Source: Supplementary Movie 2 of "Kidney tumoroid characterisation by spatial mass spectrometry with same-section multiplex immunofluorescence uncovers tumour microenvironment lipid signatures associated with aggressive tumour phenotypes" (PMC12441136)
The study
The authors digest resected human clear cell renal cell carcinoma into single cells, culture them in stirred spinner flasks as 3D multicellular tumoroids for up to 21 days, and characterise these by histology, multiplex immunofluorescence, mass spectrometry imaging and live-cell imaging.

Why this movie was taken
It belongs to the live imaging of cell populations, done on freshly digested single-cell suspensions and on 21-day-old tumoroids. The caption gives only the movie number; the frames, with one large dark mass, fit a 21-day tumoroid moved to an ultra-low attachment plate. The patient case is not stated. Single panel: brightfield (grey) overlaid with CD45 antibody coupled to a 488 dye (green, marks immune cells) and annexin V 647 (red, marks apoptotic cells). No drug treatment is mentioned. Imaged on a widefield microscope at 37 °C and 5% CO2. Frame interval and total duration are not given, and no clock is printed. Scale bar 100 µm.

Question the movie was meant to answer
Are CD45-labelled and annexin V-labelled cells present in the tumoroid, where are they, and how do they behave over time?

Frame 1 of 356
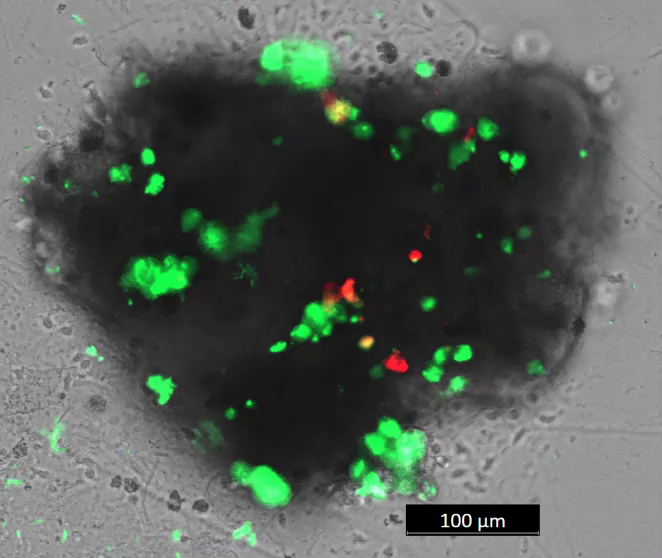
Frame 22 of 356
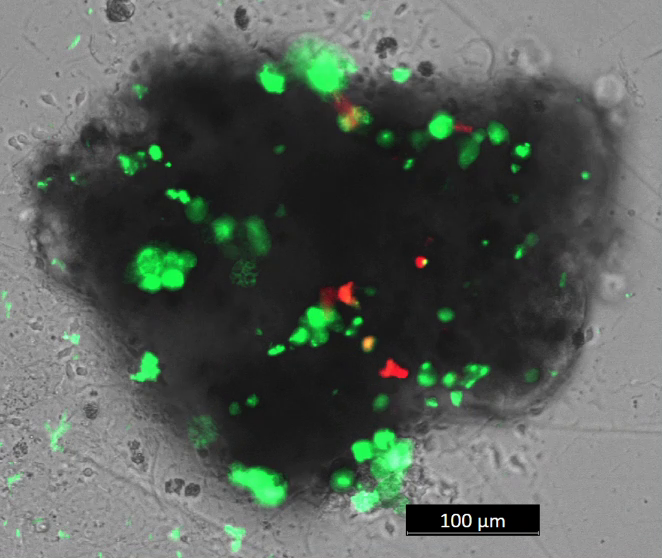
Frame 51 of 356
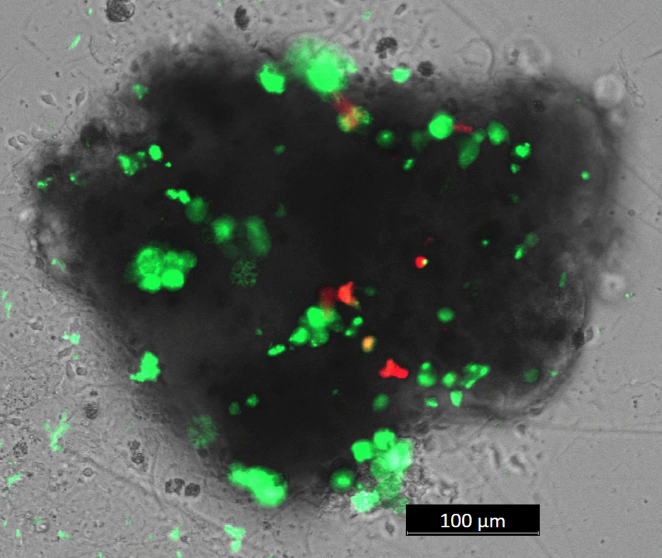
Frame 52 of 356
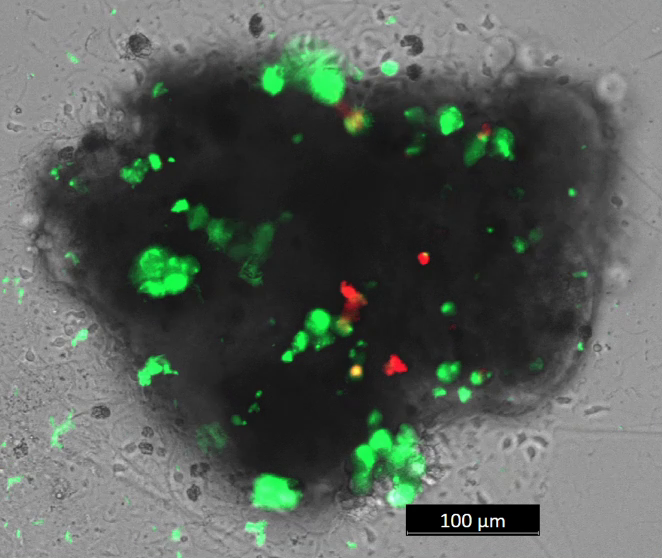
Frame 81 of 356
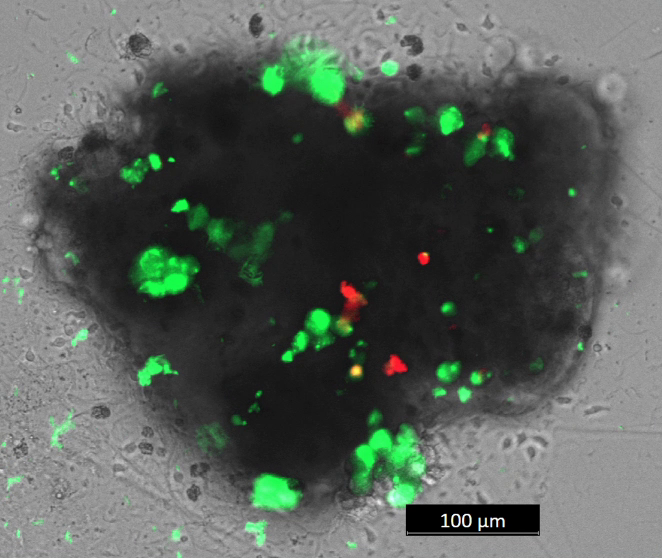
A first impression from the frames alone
Two leukocytes may use the same margin site in succession: one leaves it for the left cluster, and later a plate cell arrives there. Seen: an irregular CD45-labelled cell sits at the lower left margin from frame 1 through the frame 136 timepoint and is elongated at frame 142. By frame 173 it is gone, and an elongated cell lies beside the left cluster; by frame 198 that cell has merged with the cluster. Separately, a branched CD45-labelled cell on the plate stays put until frame 257, shifts toward the mass at 258, compacts, and steps on at 295 and 320. At 356 it lies at or very near the place the first cell had left. Known: leukocytes can follow chemokine or matrix cues, and in other systems early arrivals relay recruitment signals (swarming). Inference: the site could be a preferred docking or entry point, made by a local gap, matrix or chemoattractant, or marked by material the first cell left. The notes describe both journeys but not the shared site. With two cells and steps of unknown duration, coincidence is a real possibility.

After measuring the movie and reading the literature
Two immune cells at one spot: probably geometry
One immune cell left the rim of a kidney-tumour clump and one other later crawled to nearly the same place, but that place is also close to the nearest part of the rim from where the second cell had been resting, so no special docking site is needed to explain it.

Limits first. This is one departure and one arrival at one tumoroid, seen in 13 images at unknown intervals. The test that the idea needs, many arrivals compared with random rim points, cannot be run: only three plate objects could be followed for four or more images, and one of them reached the rim.

The two journeys are real. An irregular CD45-labelled cell stays at the lower-left rim for six images and is then gone. In the next image an elongated cell lies by the left cluster, 57 µm away. Signal lost at the rim (92k) about equals that gained by the cluster (94k), so it is probably the same cell, perhaps with a small companion; that identity is inferred. A second, branched cell on the plate rests for nine images, then covers 78 µm in four steps and ends at the rim.

The shared place is real within the precision available. The second cell ends 4-12 µm from all six former positions of the first in image coordinates. After registration to the clump, five of six are within one cell diameter, 21 µm. The data cannot say whether such a site would belong to clump or plate.

The inference of a special site is not supported. The second cell's net path is 86° to the rim, and its resting place projects onto the stretch the first cell had used. Across 16 ways of drawing the outline, the nearest rim point always lay within 21 µm of a former position of the first cell. Even a random straight heading that hits the clump lands that near (21 px, 16 µm) in 33% of cases, and the pair was picked after the fact.

Some measurements speak against my reading. Only the first two of the four steps aimed at the nearest rim; the last two turned 29° and 52° away. Two of three tracked plate objects never moved to the rim. A crude test in Movie 1 found vacated spots re-occupied more often than neighbouring ones, 16-22% against 10-13%, though without cell identity. Another part of the left rim also carries CD45 objects repeatedly. I have therefore lowered my confidence in geometry to about 65%, and leave about 8% for a docking site. No gap or structure was seen there. Cause and attraction are untested.

The paper uses the movies only to show that immune cells persist; the text read and Figs 1 and 3 show no tracks. The nearest work opened shows a second wave of neutrophils favouring endothelium primed by a first, and T cells recruited to tumouroid edges. What remains new is one anecdotal pair, which I score low.

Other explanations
1. Plain chance with a random heading (about 20%; overlaps with geometry). For: 28-40% of straight headings that hit the mass land within 16-28 px of a former cell 1 centroid; 51% of lower-left rim points had an earlier CD45 centroid within 21 px; the pair was chosen after the fact. Against: the first two steps aim straight at the rim.
2. Preferred docking or entry site (about 10%). For: co-location within about a cell diameter in image and tumoroid coordinates (5 of 6 or 6 of 6 positions); the last two steps bend away from the shortest route, ending at cell 1's former place; a possible third visitor at frame 145; the left rim near (75-100,275) also carries CD45 objects at each of nine timepoints viewed, 115-351, but whether these are successive or the same cells is unknown. Against: no excess over the geometric expectation; no gap or persistent structure seen in the blue channel, which could not reveal a chemical cue.
3. Material or signal left by cell 1 (about 2%). For: order only. Against: site empty for five timepoints and cell 2 at rest for the first three of them; no marker imaged.
4. Display, drift or splice artefact (about 3%). Reliable plate matches move 0-2 px, but plate correlations are weak (0.16-0.38); the mass moves about 22 px, well below cell 2's 104 px.
5. Identity swap (separate from the above, cannot be excluded): the elongated cell beside the cluster came from out of focus. The 92k/94k budget argues against it.

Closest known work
Nearest opened: PMC10407253 (passages). Adhered neutrophils prime endothelial hotspots so that a second wave adheres more. Same: a later leukocyte favouring a place used by an earlier one. Differs: endothelium, many cells, tested mechanism.
PMC7669268 (passages): cytotoxic T cells recruited to tumouroid edges by homotypic chemokine signalling. Same: leukocytes arriving at a tumouroid edge. Differs: cognate killing, recruitment to a mass rather than re-use of a rim site.
Abstracts only: PMC8437435 and PMC9827561 (endothelial hotspots); PMC11718817 (T cell and macrophage motility in spheroids).
Left as new: one anecdotal pair at a patient-derived kidney tumoroid rim, without evidence of site preference.

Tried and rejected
Plate registration by background texture was weak because mobile cells cover the plate; mass registration was about 0.96. Pixel re-occupancy in Movie 1 was 4.6% against 1.7% for 30 px ring shifts, inflated by persistent clumps; small objects and longer gaps gave 16-22% against 10-13%. Both excesses run against my reading but lack cell identity. Automatic plate tracking in Movie 2 gave 11 tracks, only 3 of at least 4 timepoints, too few for an arrival statistic. The strictest form of my own claim, that cell 2 followed the shortest path throughout, failed in the last 2 of 4 steps and is withdrawn. Searches for path or track re-use found no direct match.

